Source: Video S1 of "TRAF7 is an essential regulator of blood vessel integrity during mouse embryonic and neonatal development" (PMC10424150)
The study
The authors delete Traf7, which encodes an intracellular adaptor protein, in the whole mouse or only in endothelial cells, and compare mutant embryos with littermates during mid-gestation.

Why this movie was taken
It belongs to a set of wild-type and whole-body knockout embryos filmed at embryonic day 9.5 to check their condition at this stage. A single embryo, apparently out of its yolk sac, is seen whole from the side against a dark background. There is no stain or fluorescent marker; the colours are those of the tissue under the microscope lighting. One panel, about 60 frames. Frame interval, duration and scale are not given for the movie.

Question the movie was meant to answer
Is there visible heart activity in the embryo at this stage, and what does it look like?

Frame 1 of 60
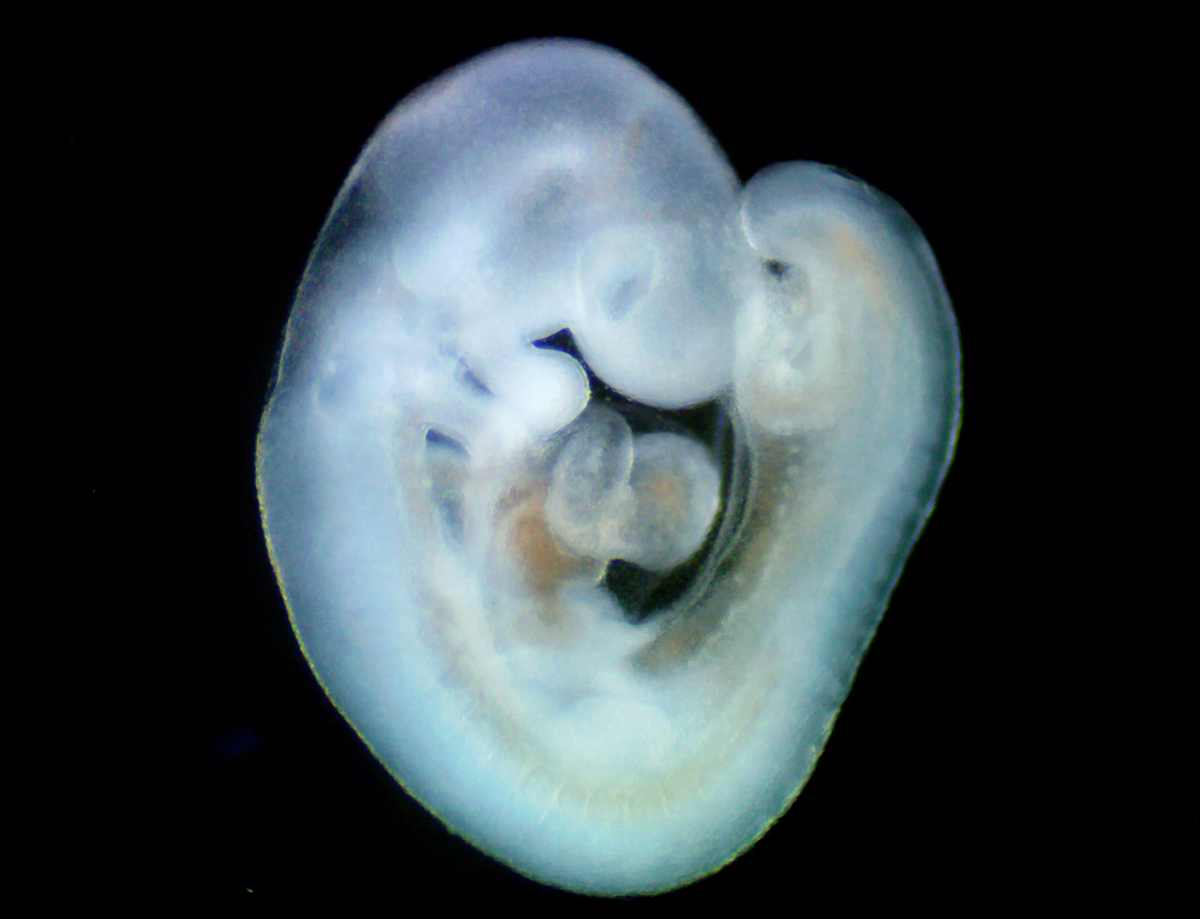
An embryonic day 9.5 mouse depends on a looped heart tube that is still becoming chambers. Blood normally enters through the sinus venosus, fills the common atrium, passes the narrow atrioventricular canal into the primitive ventricles and leaves by the outflow tract to the pharyngeal arch arteries and dorsal aortae. There is no conduction system like the adult's: pacemaker cells at the venous end start a wave that spreads through the myocardium, while endocardial cushions help limit backflow. Traf7 loss, especially from endothelium, could disturb this circuit through vessels or heart, so the movie asks whether the pump is working.

The embryo looks well formed, with brain vesicles, an eye, pharyngeal arches, a forelimb bud, and a tail curled up toward the face. Two translucent, thin-walled lobes of heart bulge beneath the mandibular arch; the one beside the arch is probably outflow tract and right ventricle, the outer one probably left ventricle. Haemoglobin-bearing primitive erythroid cells tint the latter's centre, the region behind the heart (probably atrium and sinus venosus) and a band along the caudal trunk. Blood has therefore reached heart and body, but a single frame cannot show beating or flow, nor assign genotype.

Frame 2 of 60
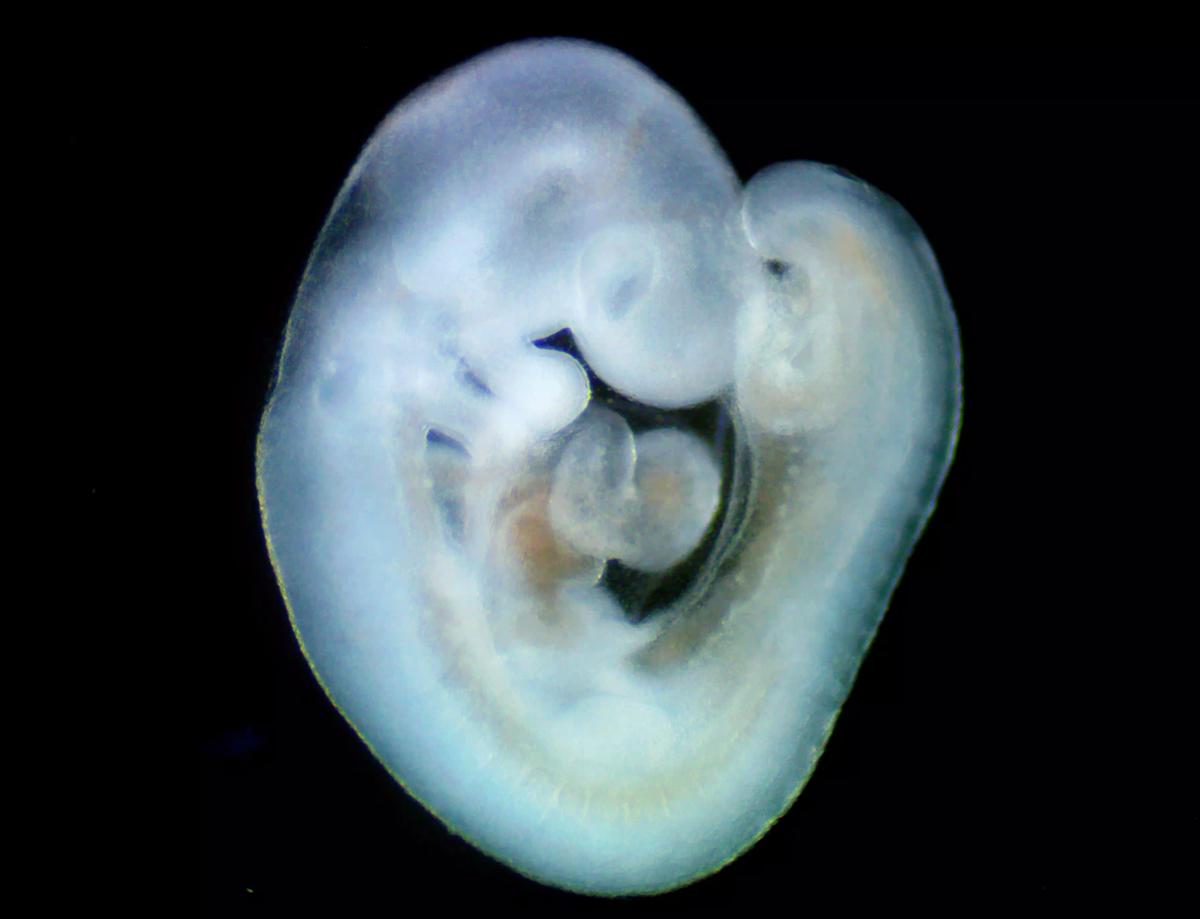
The myocardium appears to be moving by itself: both heart lobes change shape while the mandibular arch, the eye and the trunk beside them stay in place, so drift of the whole embryo does not explain it. The lobe next to the arch, probably outflow tract and right ventricle, shifts as a whole slightly toward the outer lobe, and the crease between the two becomes sharper. The outer lobe, probably left ventricle, grows about 5% taller, and the blood tint at its centre becomes slightly paler. A faint warm tint at the lower junction between the lobes also weakens.

This fits part of a contraction cycle, with wall tension and blood volume being redistributed along the loop. A lengthening outer lobe would suit relaxation, but the phase is unclear, because a paler centre could mean that erythroid cells left, spread out or simply lie at a different depth as the wall rotates. The atrial region fades very slightly and the caudal blood band does not, so flow is not demonstrated. Rhythmic beating would require these shapes to recur.

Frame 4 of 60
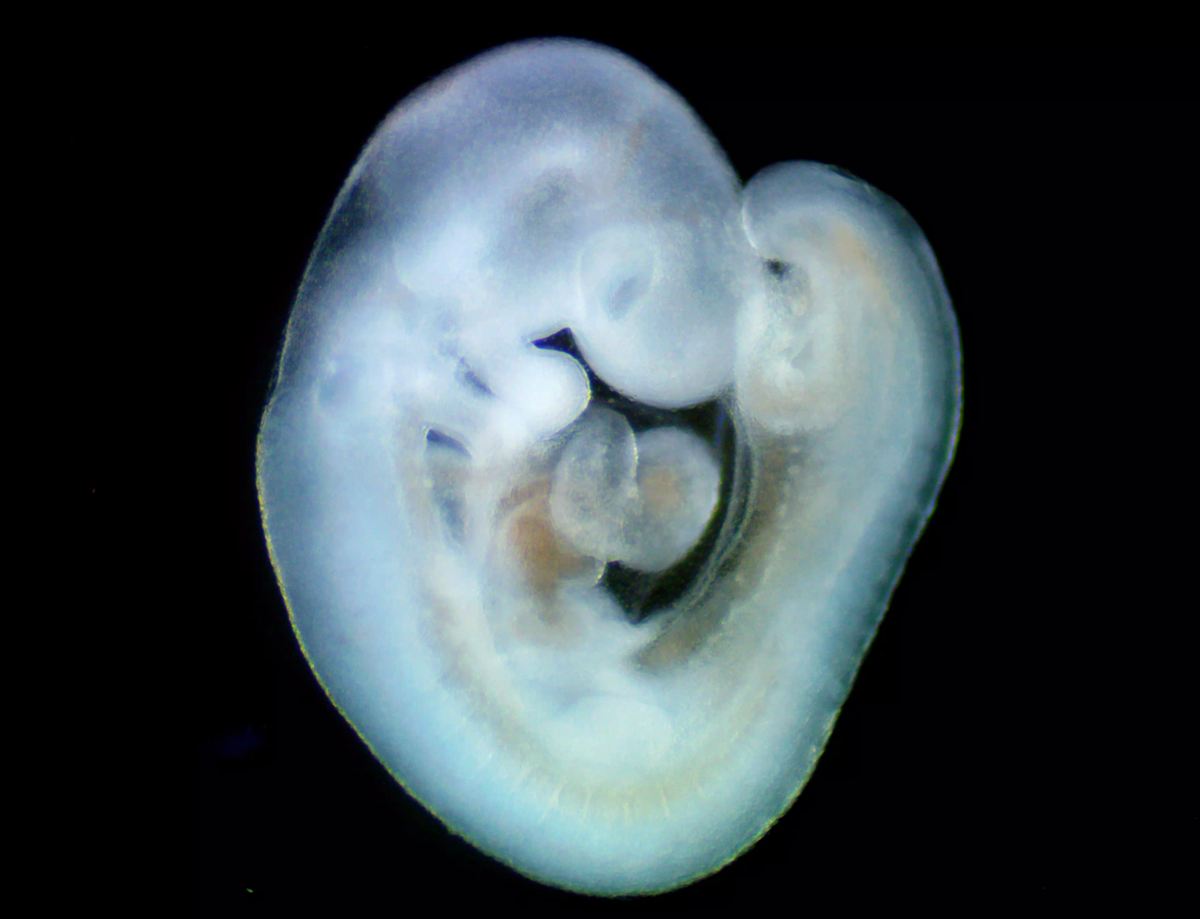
The heart is almost still over this interval, so the myocardium is probably in a quiet or slow part of its cycle rather than in a strong contraction. Neither ventricular lobe narrows abruptly. The lobe beside the mandibular arch, probably outflow tract and right ventricle, edges only slightly further toward its neighbour, continuing the earlier shift, while the outer lobe, probably left ventricle, keeps nearly the same outline.

The erythroid tint in the outer lobe is a little more diffuse, and the blood-rich area behind the heart, probably atrium and sinus venosus, looks slightly duller. Blood may be redistributing slowly between chambers, but such small differences could equally come from tissue depth or image variation. The band of blood along the caudal trunk holds its place, with no visible pulse. Without a frame interval, this pause cannot be read as a slow heart rate, and no full beat has yet been seen.

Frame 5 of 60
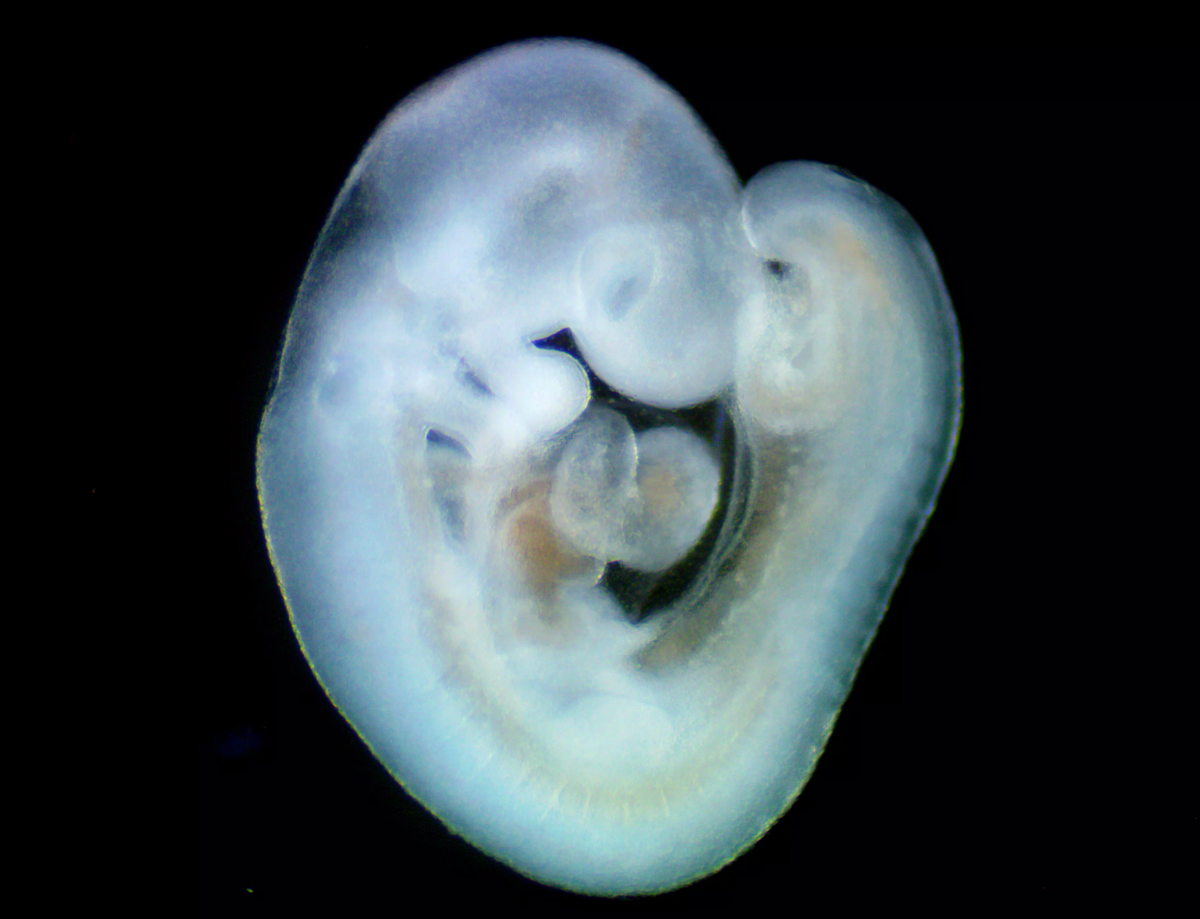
The heart holds its shape over this interval: both ventricular lobes, the crease between them and the erythroid-tinted centre of the outer lobe (probably left ventricle) are essentially unchanged. The myocardium is therefore still in the quiet stretch noted before, either resting between contractions or passing through a slow turning point of the cycle, and two neighbouring frames cannot separate these.

The blood-rich region behind the heart, probably atrium and sinus venosus, keeps the tint and borders it had at frame 4. Its earlier slight dulling has therefore levelled off as the lobes came to rest instead of reversing, which fits blood or tissue depth settling after the movement, though a change this small proves neither. The caudal blood band also stays put, so neither atrial filling nor flow through the trunk vessels is shown here. The earlier shape change in the lobes remains the only clear evidence of cardiac activity, and it has not yet repeated.

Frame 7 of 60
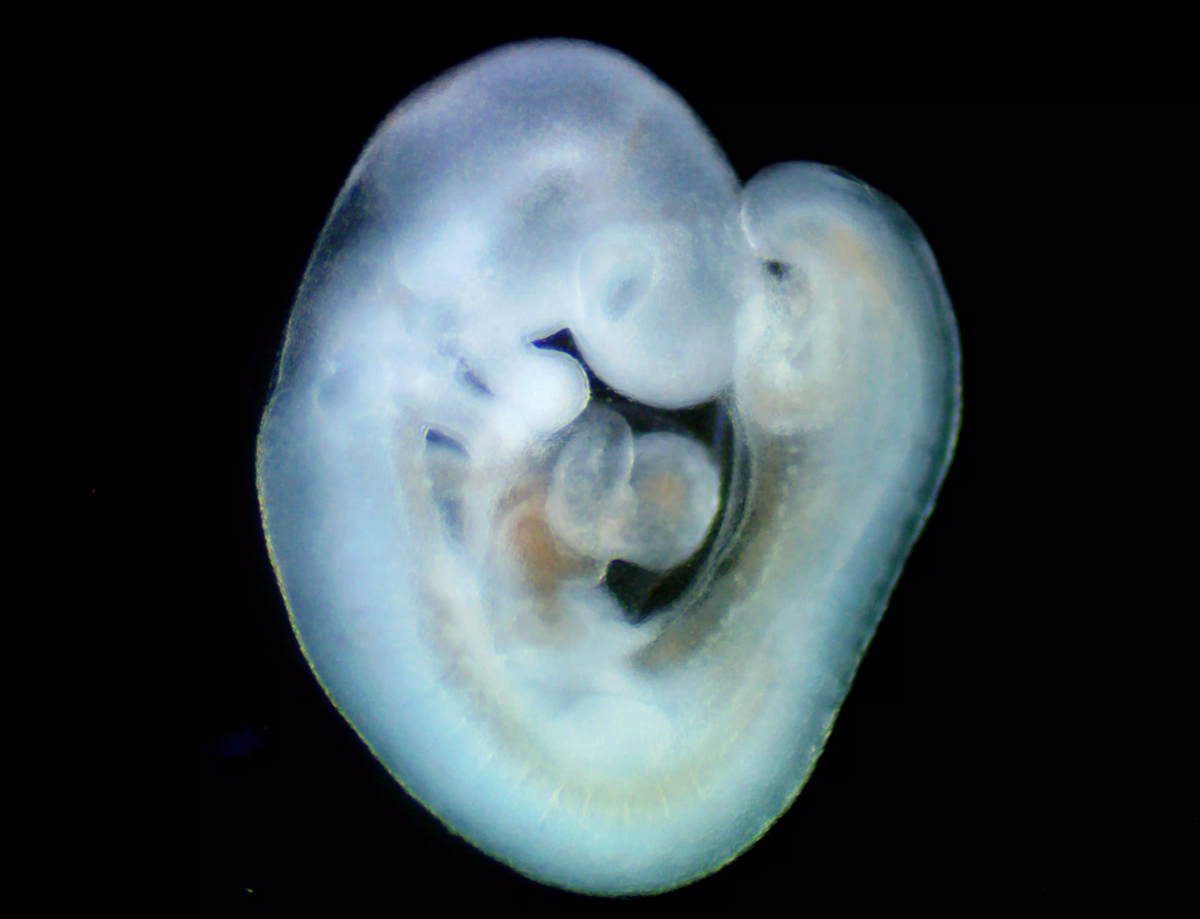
The myocardium has left its quiet stretch and is moving again, now in the opposite direction. The lobe beside the mandibular arch, probably outflow tract and right ventricle, swings back toward the atrial side and away from its neighbour, while arch and trunk stay in place. Most of this comes in a sudden step after a nearly still period, so active contraction or quick elastic recoil is more likely than slow settling.

The outer lobe, probably left ventricle, becomes about 5% shorter and bulges low down toward the trunk, and the crease between the lobes is less sharp there. The loop therefore seems to deform as one connected tube, with tension in one segment pulling on the next. Warm tint appears at the lower junction between the lobes and strengthens slightly in the atrial region, perhaps because blood collects there or a turning wall exposes deeper blood. This out-and-back motion is the first sign of a possible beat cycle, although a single reversal does not establish rhythm. Systole, relaxation and ejection remain unresolved.

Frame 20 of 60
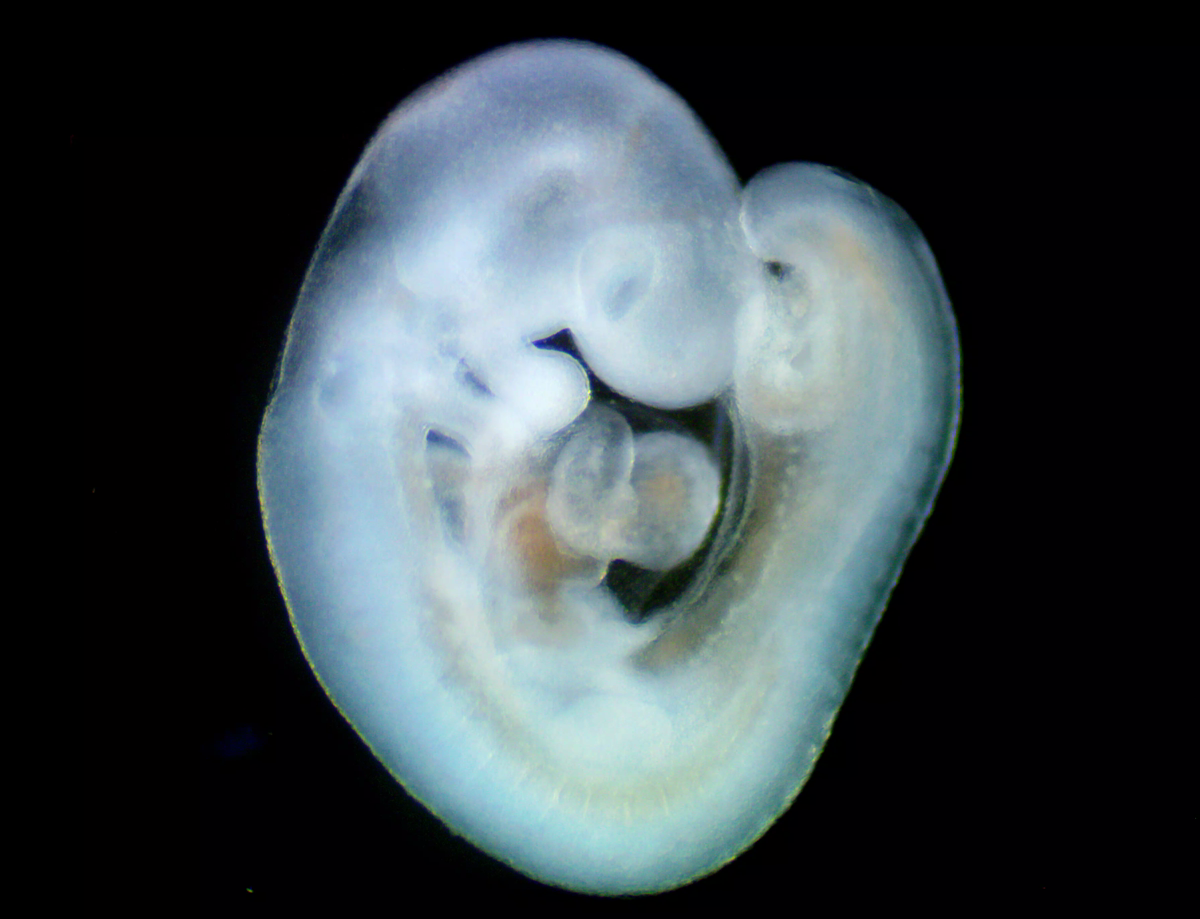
The heart is beating: the out-and-back motion first seen at frame 7 now recurs at frames 14 and 20, so the myocardium is being excited repeatedly, probably by pacemaker cells at the venous end. In each beat the outer lobe, probably left ventricle, shortens by about 5%, while the lobe beside the mandibular arch, probably outflow tract and right ventricle, swings toward the atrial side with almost no change in width. Both then return and rest for most of the cycle. The cycle takes roughly six frames, but without a frame interval this gives no heart rate.

The brief shortened state is probably contraction and the longer rest relaxation and filling, which makes the earlier "quiet stretch" a normal part of the beat. At frame 13 the outer lobe has begun to shorten before the crease of its neighbour moves, a first hint that contraction runs along the loop. At frame 20 warm tint strengthens at the lower junction between the lobes and in the atrial region. Erythroid cells may gather there while the ventricle contracts, or moving walls may expose deeper blood. The caudal blood band keeps its tint, so forward flow remains unproven.

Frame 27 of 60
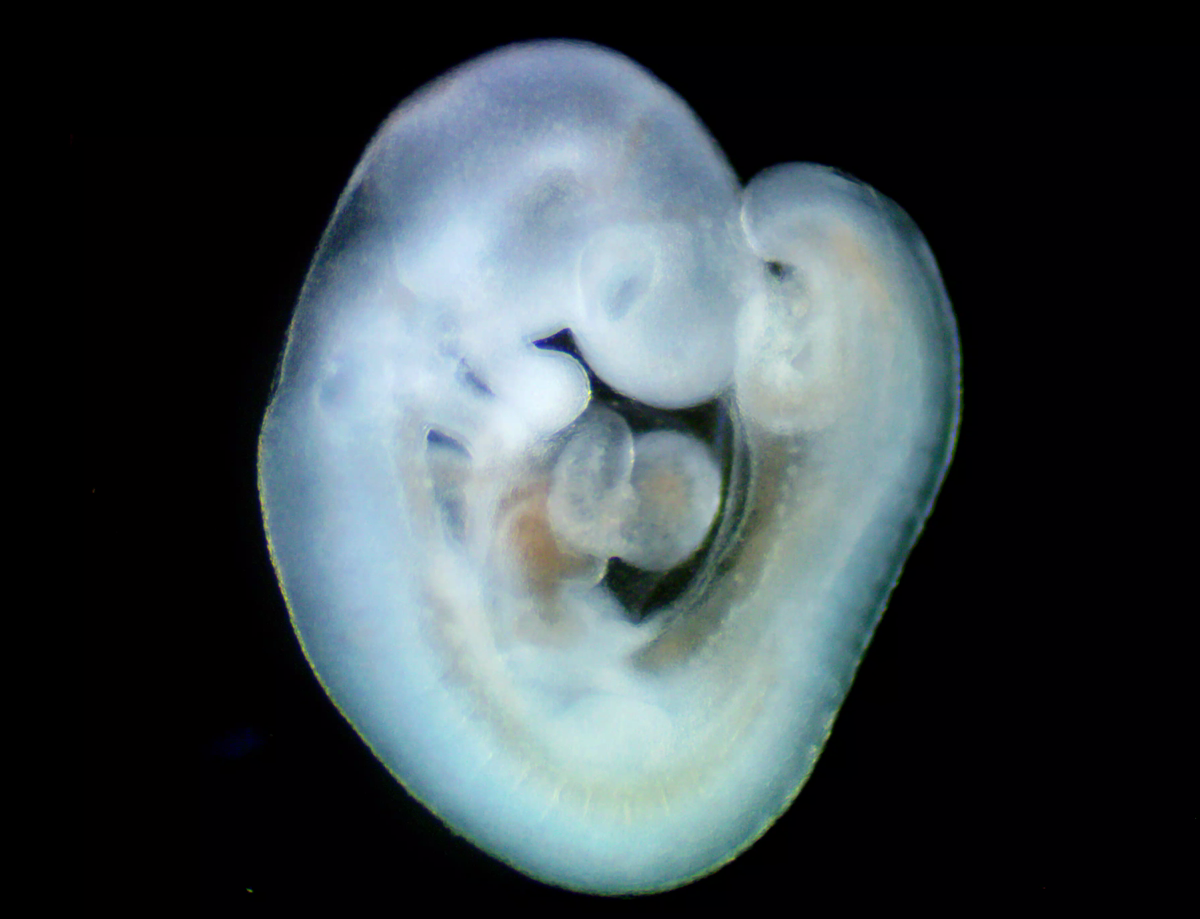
The heart keeps beating with the same pattern. Both lobes relax soon after frame 20, rest for several frames and are displaced again at frames 26 and 27: the outer lobe, probably left ventricle, shortens by about 5%, and the lobe beside the mandibular arch, probably outflow tract and right ventricle, swings toward the atrial side. That again gives roughly six frames per visible cycle, although faster beats could be missed between frames. Repeated pacemaker-driven excitation therefore still spreads through the myocardium well enough to produce a similar deformation each time.

The warm tint at the lower junction between the lobes returns at 26 but has nearly gone by 27, while the inner lobe is still fully displaced. The tint therefore belongs to the early part of the beat, which suits erythroid cells passing through slightly better than a wall that has simply turned, though it excludes neither. The atrial region also warms at 26 and then fades, perhaps filling or being pressed during ventricular contraction. The caudal blood band is unchanged. There is no lasting dilation, blood pooling or failing contraction, but forward flow and genotype remain undetermined.

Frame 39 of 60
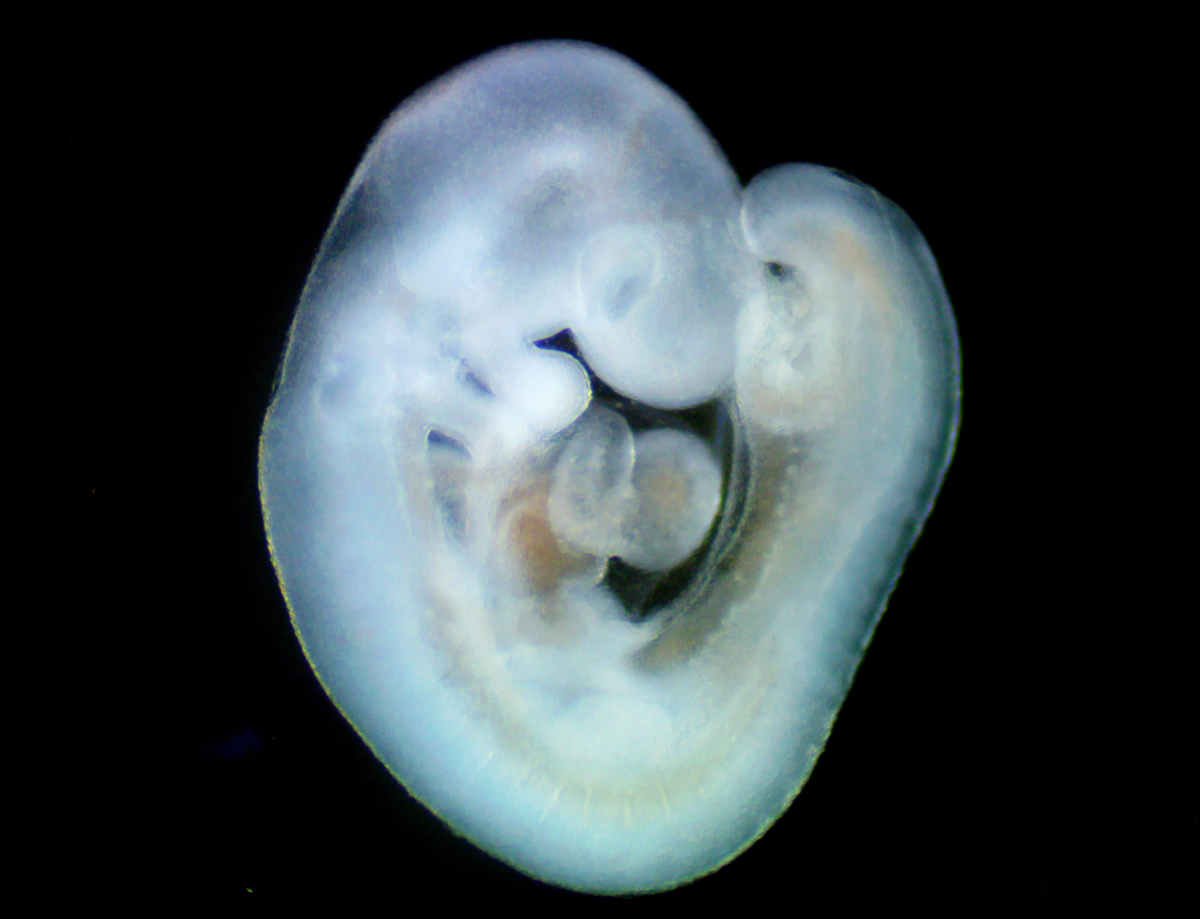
The heart is still beating in a steady state: the myocardium goes through the same deformation and returns to nearly the same shape, with no clear loss of strength since frame 27. Beats fall at frames 32–33 and 38–39, so the spacing remains roughly six frames, which suggests regular excitation from the venous pole, although sparse sampling could make a faster rhythm look this slow.

These two beats show an order within the heart. The outer lobe, probably left ventricle, has already shortened at frames 32 and 38 while the crease of the lobe beside the mandibular arch, probably outflow tract and right ventricle, still rests; the crease then swings at 33 and 39, when the outer lobe is already lengthening. This fits a contraction that reaches the outflow end last. In other mouse embryos of about this stage conduction is faster in the ventricles than in the outflow tract (PMC7403774). Warm tint at the lower junction and in the atrial region rises at 38 and has largely faded at the junction by 39, so it goes with the early part of the beat. Between beats the blood tint of the outer lobe recovers, so erythroid cells are neither emptying lastingly nor accumulating. The caudal band is unchanged, and neither net forward flow nor genotype is shown.

